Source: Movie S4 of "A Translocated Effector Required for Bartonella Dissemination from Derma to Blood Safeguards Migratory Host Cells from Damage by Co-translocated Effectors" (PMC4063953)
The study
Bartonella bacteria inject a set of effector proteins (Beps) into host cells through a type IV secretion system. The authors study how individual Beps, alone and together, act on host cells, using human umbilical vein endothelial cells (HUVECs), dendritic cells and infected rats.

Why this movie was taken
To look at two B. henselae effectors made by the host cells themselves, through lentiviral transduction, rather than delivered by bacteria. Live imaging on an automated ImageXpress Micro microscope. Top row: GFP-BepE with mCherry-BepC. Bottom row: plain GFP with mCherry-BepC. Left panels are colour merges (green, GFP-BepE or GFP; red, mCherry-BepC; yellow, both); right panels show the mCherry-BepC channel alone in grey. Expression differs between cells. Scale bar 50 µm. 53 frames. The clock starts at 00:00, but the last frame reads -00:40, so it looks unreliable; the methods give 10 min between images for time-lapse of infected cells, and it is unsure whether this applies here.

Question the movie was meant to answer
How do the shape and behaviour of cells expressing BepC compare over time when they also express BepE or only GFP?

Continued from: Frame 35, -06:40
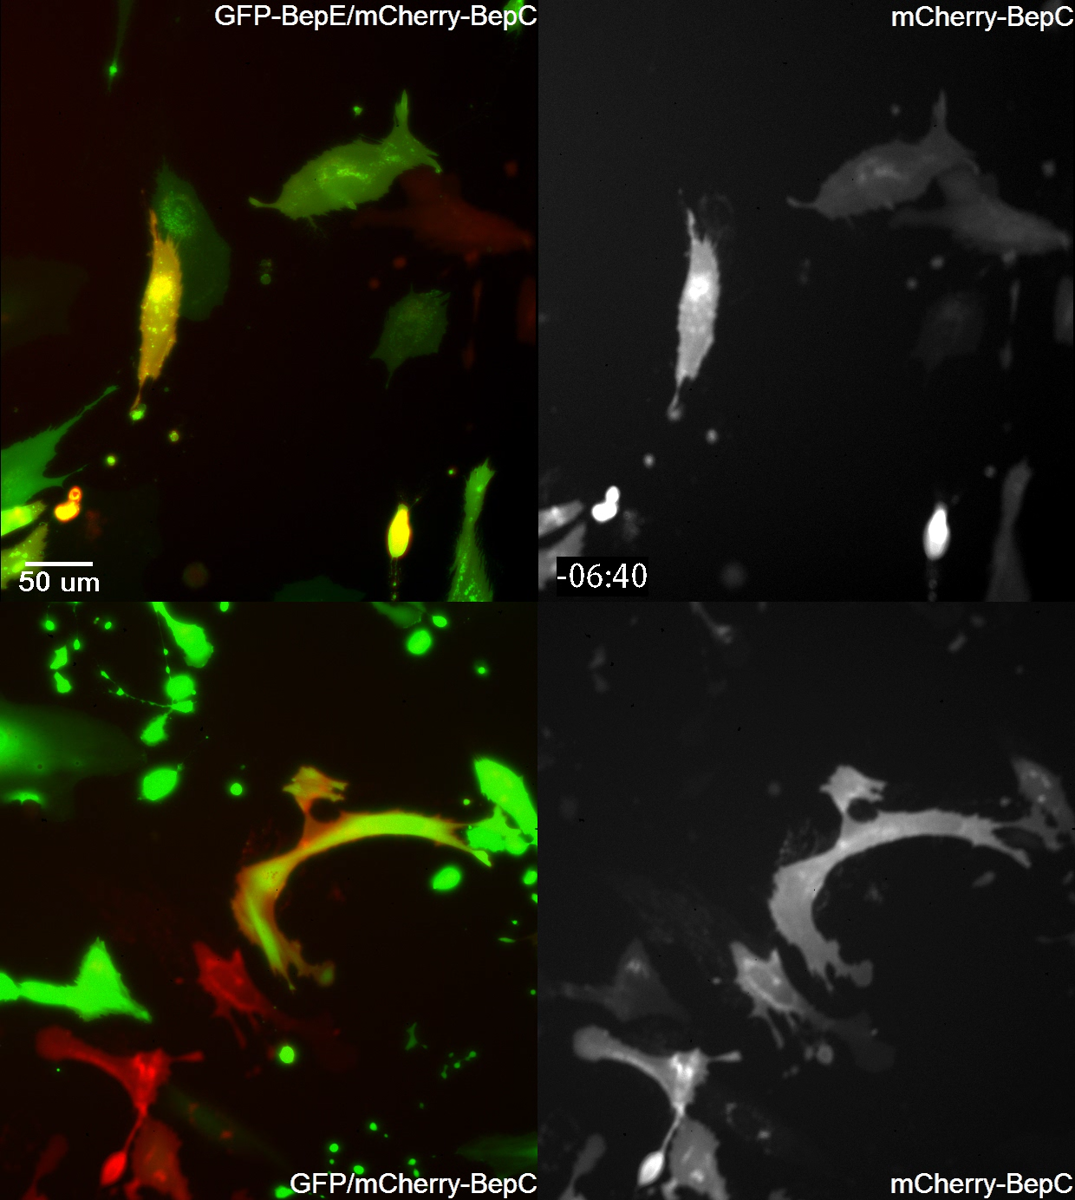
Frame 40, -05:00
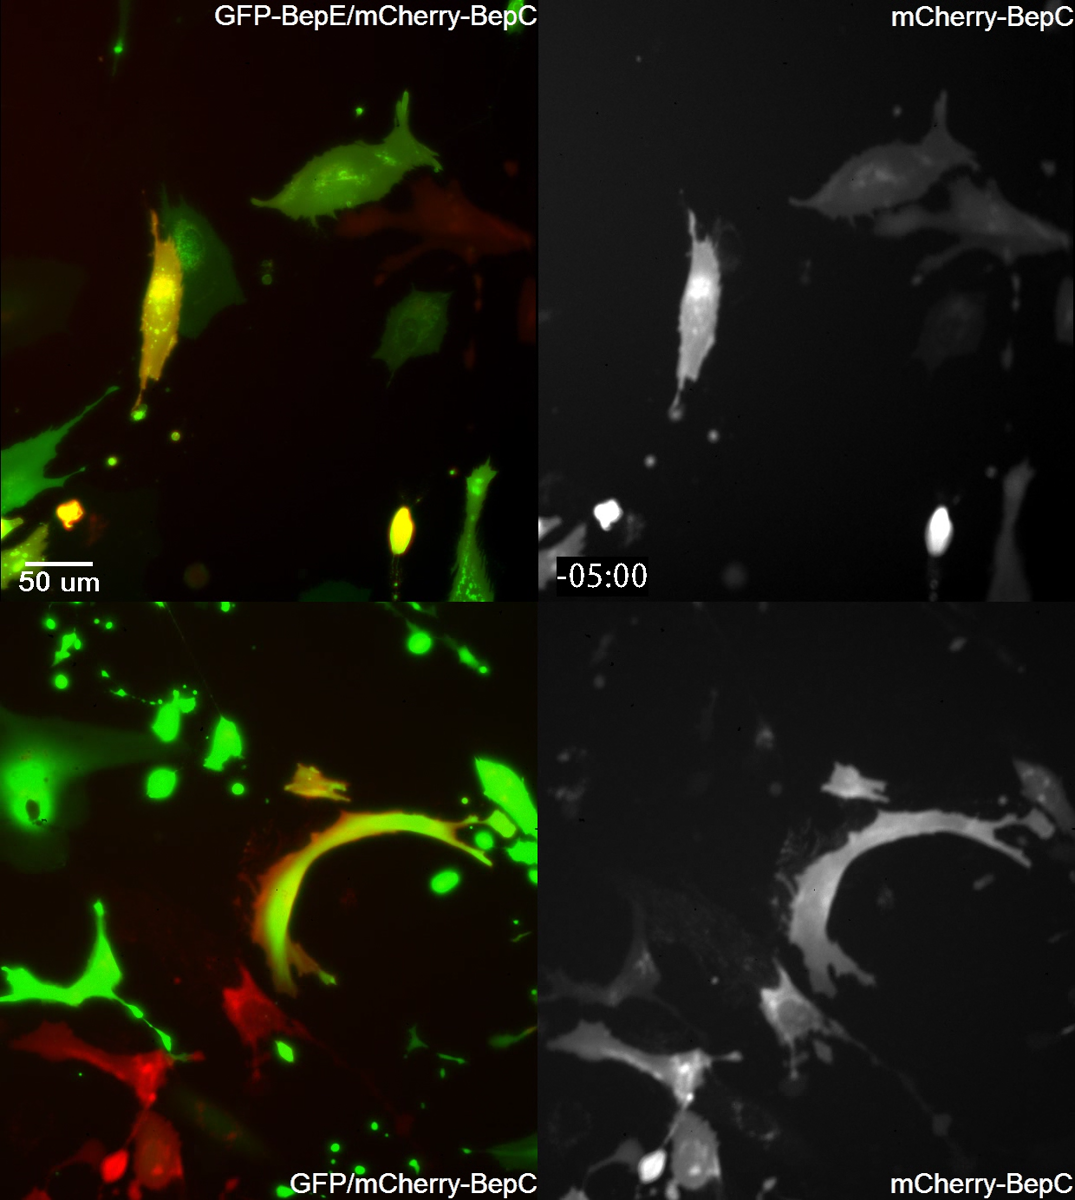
The large control BepC cell now loses the side lobe whose neck had been narrowing: the neck parts within the first 40 minutes. The piece stays where it was anchored, still holding GFP and BepC, while the stump on the parent shrinks back and the body smooths into a crescent. That recoil suggests the neck was under tension, so contraction against an anchored lobe remains the likeliest cause.

The same failure appears in its neighbours. A BepC-rich cell draws its broad tail lobe into a long thread ending in a small bulb. A strongly GFP-positive cell with dim but visible BepC grows one bulb-tipped process and one beaded strand. Farther up, a GFP-bright lobe travels well over a nuclear diameter, trailing an ever finer thread, so motility persists beyond the tether.

With BepE, the large spindle cell is again steady, while the BepE cell with faint BepC keeps crawling beside it and its neighbour's tail tip, bright in GFP-BepE, goes on retracting without shedding a visible piece. The dim BepC cell without obvious BepE pushes a new finger back over its two shed drops, and the nearer one is no longer distinct, so a shed piece may be recovered.

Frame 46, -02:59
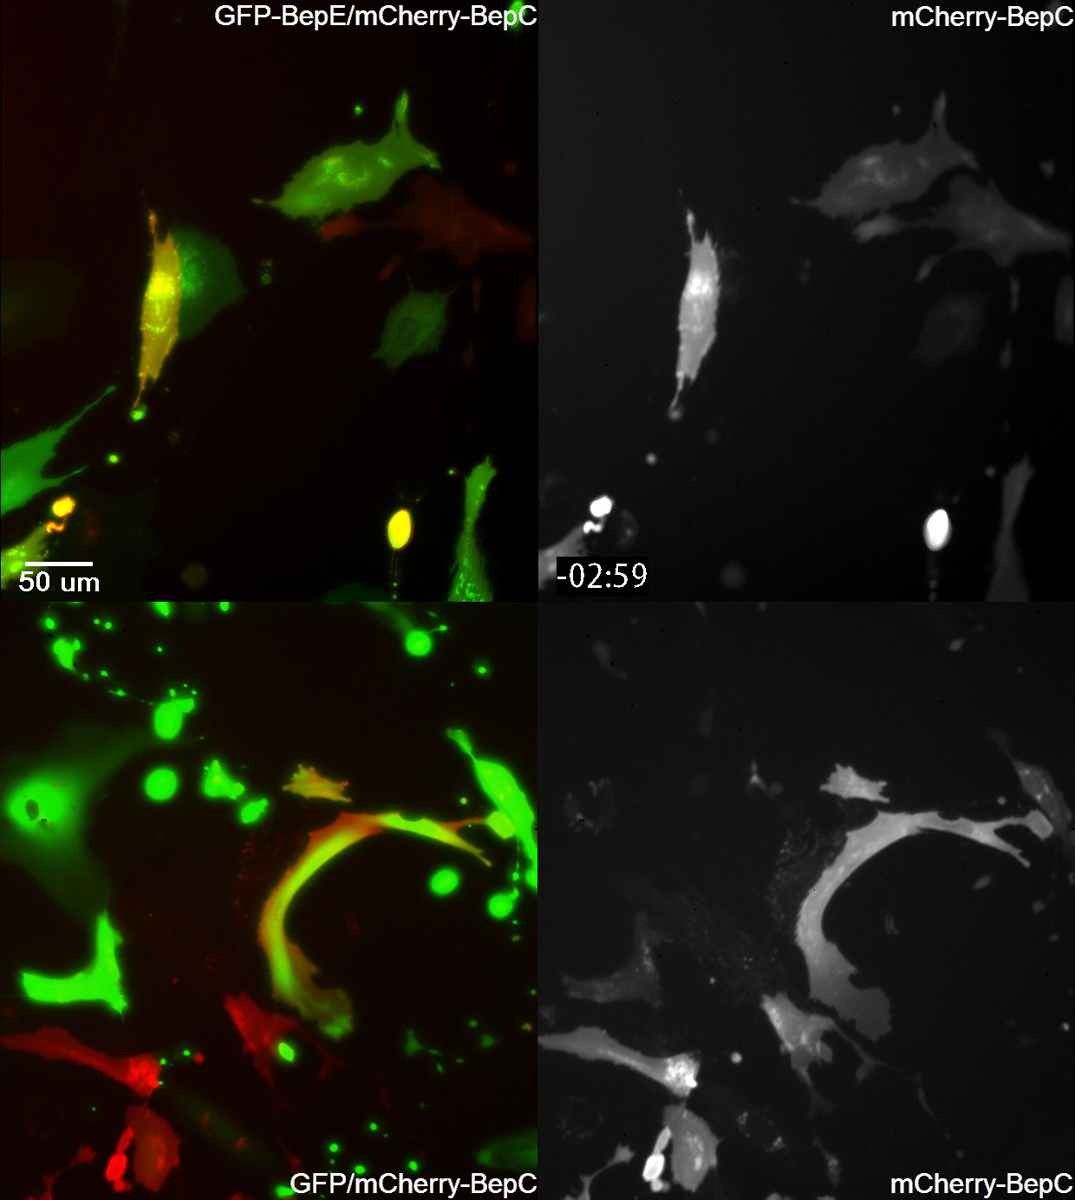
The large control BepC cell turns its lower arm into a leading edge. The branched tip fills in over this interval and fans out into a thin, ruffled sheet, probably a lamellipodium, so BepC has not blocked spreading. The upper arm stays narrow and forked, and the earlier severed lobe remains where it was.

Around it, tethers resolve in different ways. A BepC-rich cell with little GFP loses the bulb of its short side process, which is left as an isolated drop. The strongly GFP-positive cell with dim BepC draws in its far limb, and its beaded strand separates and disappears by the end, leaving specks; some beads may have been reabsorbed. The travelling GFP-bright lobe no longer shows its thread and squeezes into two lobes across a neck. By contrast, a broad GFP cell with only faint perinuclear BepC spreads smooth sheets and stays whole, so neither GFP nor the culture forces every cell to tear.

With BepE, the large spindle cell stays steady. A small compact body holding both proteins swings its thin curled tail out again after folding it in; it has had this form throughout and is probably a fragment or dying cell rather than one dividing. The dim BepC cell without obvious BepE narrows one arm behind a broader tip and appears to leave a finger behind, though a faint link could remain.

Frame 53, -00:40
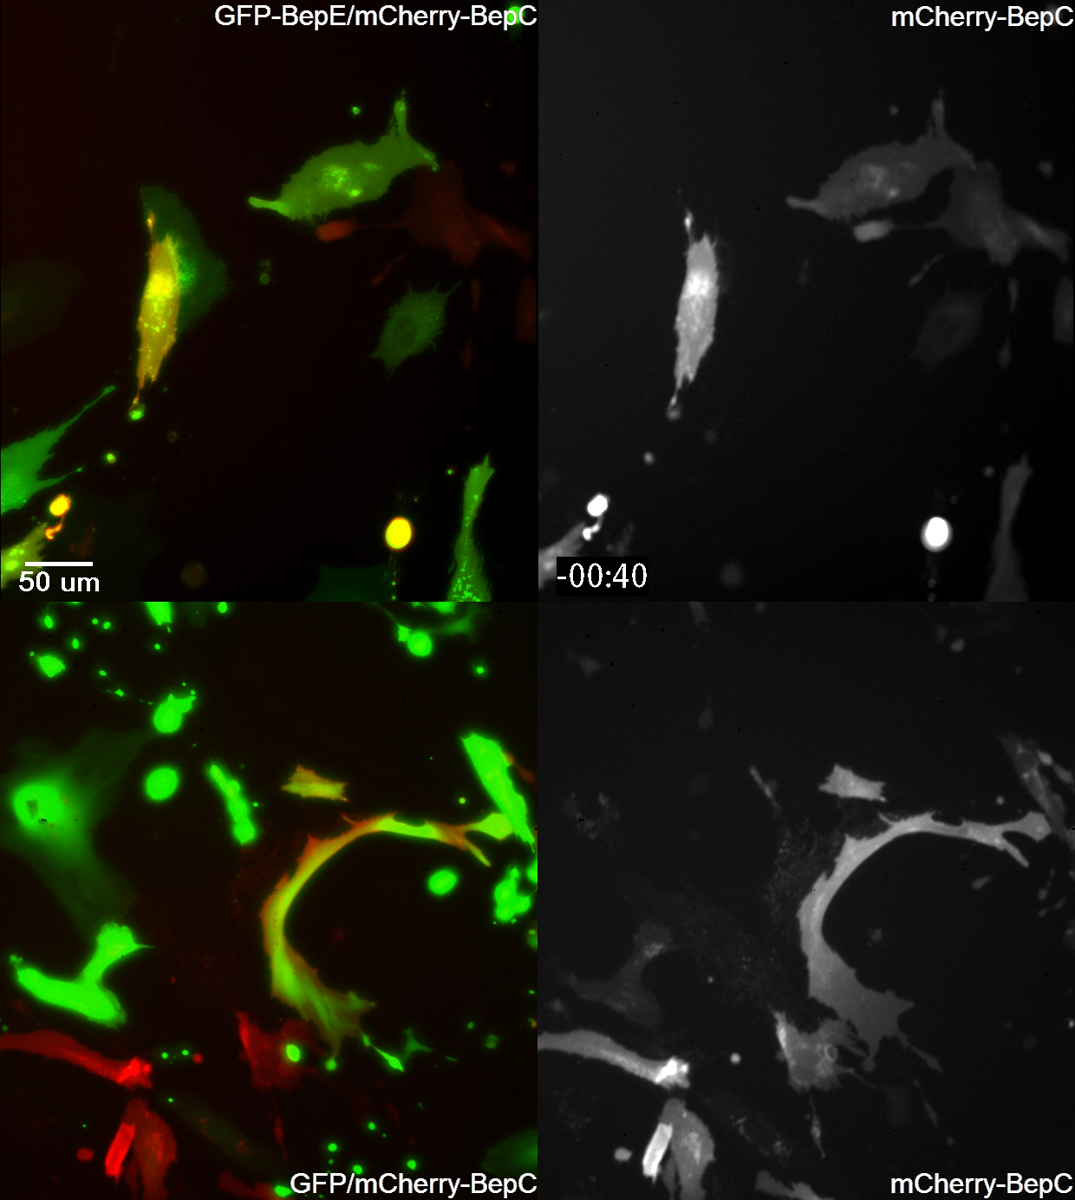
The large control BepC cell keeps advancing its lower front, and then tears there too. The ruffled tips of the sheet brighten in GFP and gather into a lobe, which balls up at the edge and moves outward, stretching into a spindle on a thread by the end; it carries some BepC as well. A second bulb hangs from the same edge on a short stalk. The continuous sequence suggests cytoplasm drawn out of the front itself, so tethering is not confined to the rear.

Narrowing reverses elsewhere: the travelling GFP lobe refills its neck into one elongated body, and the strongly GFP-positive cell with dim BepC refills its bulb-tipped limb into a broad front.

With BepE, the large spindle cell ends the movie whole, and the BepE cell with faint BepC sits against it, spreading afresh toward the end it came from. The most BepC-bright cell pulls in from about 31 to 25 µm and is almost round. The dim BepC cell without obvious BepE pulls in its body and draws one arm into a thread behind an anchored bulb, still linked, while the end of its lower finger lies as a separate strip.

Overall, the movie favours BepE limiting BepC-associated tethering and fragmentation, without abolishing it or the contraction itself. Unequal expression, few cells and fragments from GFP-bright control cells limit the comparison.

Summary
Cell migration needs front protrusion, contraction and rear release to work together. In the GFP/BepC cells, protrusion continues but parts of the cell stay anchored, so contraction probably draws them into tethers. Other work shows that BepC activates GEF-H1, RhoA and ROCK, builds stress fibres and stabilises focal adhesions (PMC7842913, PMC7842960). If 00:00 stands for -18:00 and steps are 20 minutes, filming lasted about 17 hours. The large control cell forms a bulb on a thread by -14:20 and loses it by -13:40. It stretches into a long-armed shape by -08:40, sheds its side lobe before -05:00, fans out its lower end by -02:59, and draws a further piece out of that front by -00:40. Some neighbours also shed pieces, although several narrowed necks refill, so narrowing alone does not commit a cell to breakage.

With BepE, the large BepC-rich spindle cell stays whole and nearly stationary. The weaker co-expressing cell's lobe moves off on a thread by -14:20, and its body then keeps its outline. A BepE cell with faint BepC carries its nucleus roughly 180 µm in 15 hours and brings its rear along, while its neighbour retracts a long tail. The most BepC-bright co-expressing cell shortens from more than 65 µm to 25 µm and rounds up, so BepE does not abolish contraction.

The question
The movie answers the question partly. BepC cells with GFP repeatedly form long tethers and fragment, most clearly at -14:20, -13:40 and -05:00. Most BepC cells with BepE remain coherent from 00:00 to -00:40. In that same field, a dim BepC cell without obvious BepE tears off finger ends at about -11:00 and -07:20 and ends with a bulb on a thread. This favours BepE limiting BepC-associated fragmentation, probably by restoring rear release. The study's infection movie of bacteria lacking BepE points the same way: an actin-labelled cell trails a long thread and leaves pieces, while cells given BepE back stay spread.

The BepE cell that crawls farthest has only faint BepC, and the BepC-rich spindle cell hardly moves, so rear release under high BepC is little tested. One co-expressing cell still lost a lobe. Few cells, unequal doses, fragmentation in GFP-bright cells with barely detectable BepC, and no BepE-only control limit the inference, although one spread GFP cell with trace BepC stays whole. Adhesion and contractility were not labelled.

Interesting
1. Severed pieces in the control keep changing shape for hours, including the dumbbell at -08:40 that later rounded, and some drops or pieces seem to be taken back when an arm grows over them. They may be resealed, motile cytoplasts. I am fairly sure of the activity but not that they lack nuclei, since BepC made by host cells can segment nuclei (PMC7842913). Nuclear and actin markers, with a dye-exclusion test, would check this.

2. The most BepC-bright BepE/BepC cell rounds up by -00:40, leaving dotted lines where its ends had been. This could be detachment, death, mitotic rounding or strong contraction. The rounding is clear, its cause is not. Longer filming with a DNA dye and a caspase reporter, plus a ROCK inhibitor, could separate these.

3. BepC-positive streaks and specks cover the ground vacated by the large control cell and its BepC-rich neighbour, visible from about -13:00 and persisting to -00:40. By -05:00 those beside the large cell are nearly half again as bright as the background, while GFP is almost absent from them. They could be retraction fibres, migrasomes or adhesion remnants that keep membrane-bound BepC. That a footprint exists is clear, what it is made of is not. A membrane dye, a tetraspanin-4 marker, an adhesion marker, and mCherry alone as control would test it.

4. GFP-BepE is bright at the tip of the long tail that retracts about 95 µm between -12:00 and -05:00. The study's own movie of GFP-BepE cells marks similar transient enrichment at the rear. BepE might act where adhesions must let go, but pooled cytoplasm in a shrinking tail could look the same; a second cytosolic marker would tell them apart.

